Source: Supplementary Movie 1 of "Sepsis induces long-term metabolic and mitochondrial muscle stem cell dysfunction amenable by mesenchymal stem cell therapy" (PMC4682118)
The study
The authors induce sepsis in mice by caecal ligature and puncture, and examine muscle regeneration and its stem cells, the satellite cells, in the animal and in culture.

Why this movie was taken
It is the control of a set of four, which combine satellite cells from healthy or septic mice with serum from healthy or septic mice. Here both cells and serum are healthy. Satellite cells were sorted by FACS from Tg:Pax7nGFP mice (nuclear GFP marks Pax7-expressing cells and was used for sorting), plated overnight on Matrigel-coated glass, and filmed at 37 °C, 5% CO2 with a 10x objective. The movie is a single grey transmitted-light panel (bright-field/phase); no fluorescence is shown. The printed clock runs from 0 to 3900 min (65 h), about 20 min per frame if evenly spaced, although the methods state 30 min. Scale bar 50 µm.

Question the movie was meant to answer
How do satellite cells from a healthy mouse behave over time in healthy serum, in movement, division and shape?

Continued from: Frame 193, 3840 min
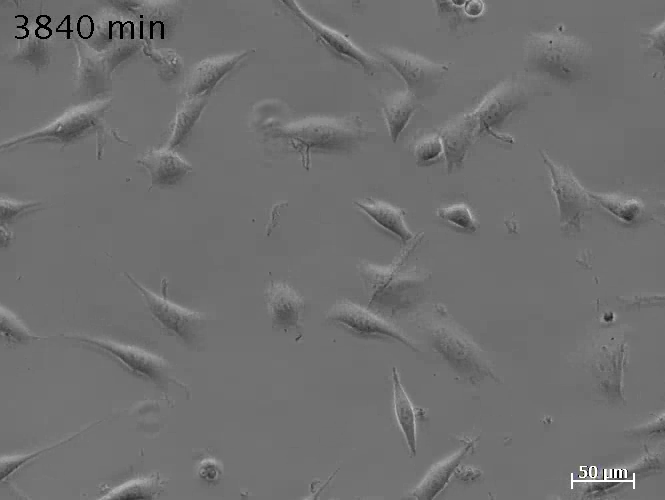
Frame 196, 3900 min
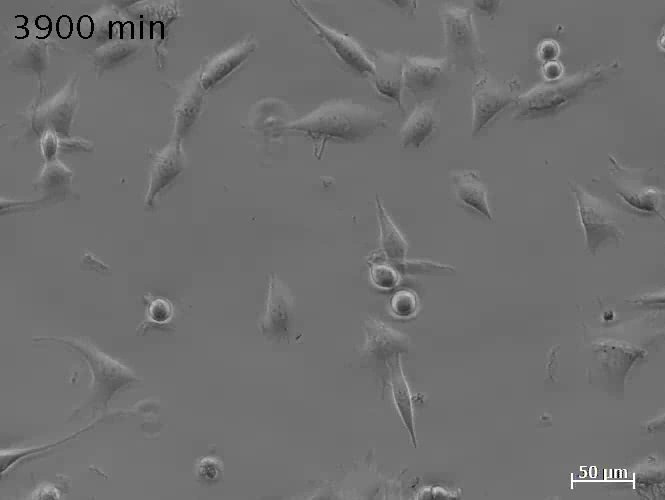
The healthy satellite cells end the movie in another clustered round of division, confirming the possible start noted at 3840 min and keeping the rhythm near 10 h. An upper-left spindle was a sphere by 3860 min, a pair by 3880, and by 3900 one sister was flattened with the other narrow and bright against it. The broad upper-right cell rounded by 3880 and was paired by 3900. In the last 20 min, two of three neighbouring central cells became large, separate spheres, probably both in mitosis rather than sisters, and a left-hand cell rounded, leaving short tethers, probably retraction fibres anchored to the Matrigel.

Daughters from about 3820 min are spread again, and the upper-right group has thinned to a narrow contact. The left-hand chain stays aligned but its cells remain distinct. The lower-edge compact cell still shows no recovery, and engulfment of the right-hand body remains unresolved.

Over 65 h, then, these cells kept crawling, reshaping and dividing, with no clear fusion. Shape alone cannot show whether they still express Pax7.

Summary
Satellite cells normally lie quiescent on muscle fibres; isolation and culture activate them. Here the healthy cells gripped Matrigel, crawled by front protrusion and tail release (presumably Rac-driven actin and Rho-myosin), and let go of it to divide. Two attached cells were in view at 0 min; a second pair settled from the medium by 100 min. All were migrating by 500 min, often near 1 µm/min, with later bursts near 2.5 µm/min. The first three divisions came between 680 and 880 min. All seven resulting cells divided again at about 1380–1460 min, and clustered rounds followed near 2000, 2580 and 3180 min, with another under way from about 3800 to 3900 min. Followed directly, early cells took about 10–12 h between divisions; the rhythm later loosened, with stragglers between rounds. In mitosis, spread cells became spheres, then pairs, and usually respread within 60–80 min. Numbers rose to about twelve by 1500, twenty by 2500 and thirty by 3000 min, although cells also crossed the field's edges. Contacts repeatedly broke. A few cells stayed compact and may have been dying, but most kept proliferating.

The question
Healthy satellite cells in healthy serum are motile, repeatedly dividing and highly changeable in shape. They switch between fans, stars and spindles (2500 min), round up and pair during division (3240 and 3900 min), and soon crawl again (3700 min). Comparing 0 with 3900 min shows the expansion. The movie answers clearly for shape and the presence of division, but only partly for rates: it is one field with open edges, and lineages are easy to follow only while cells are few. If frames were really 30 min apart, the early cycle would be 15–18 h and speeds a third lower; on cultured fibres a 10 h average was reported between the first two observed divisions (PMC3157006). The movie cannot show Pax7 status or commitment, nor, alone, any effect of sepsis. In the companion field of septic cells in healthy serum, two cells became only about seven or eight over the same clock, but that is again one field.

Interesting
Division stayed clustered through about six rounds. Close birth times plus inherited cycle length could explain this, as could a shared culture stimulus. It contrasts with satellite cells on fibres, whose divisions were not synchronous (PMC3157006); here few founders seeded the field. I am confident of the early clustering, less of its cause. Tracking lineages with a FUCCI reporter across several fields would separate kinship from a shared trigger.

After several divisions, one sister spread while the other stayed round on or against it (1440, 3240, 3700 min). The delay is clear; tilted cleavage limiting access to Matrigel is my likely explanation, and unequal fate is speculative. Confocal imaging of spindle angle and integrin adhesions, then Pax7 and MyoD staining of the tracked sisters, would test both.

Granular strands gathered around cells and moved with them (2500, 3240 min), though many drifted freely when only four cells were in view (500 min). Cells may be pulling up Matrigel, secreting matrix or carrying cell remnants. Sampled frames of the septic-cell companion show none, so they are not an inevitable product of this culture. I am moderately sure they are external material, unsure of their source. Fluorescent laminin, membrane dye and fibronectin staining could distinguish these sources.

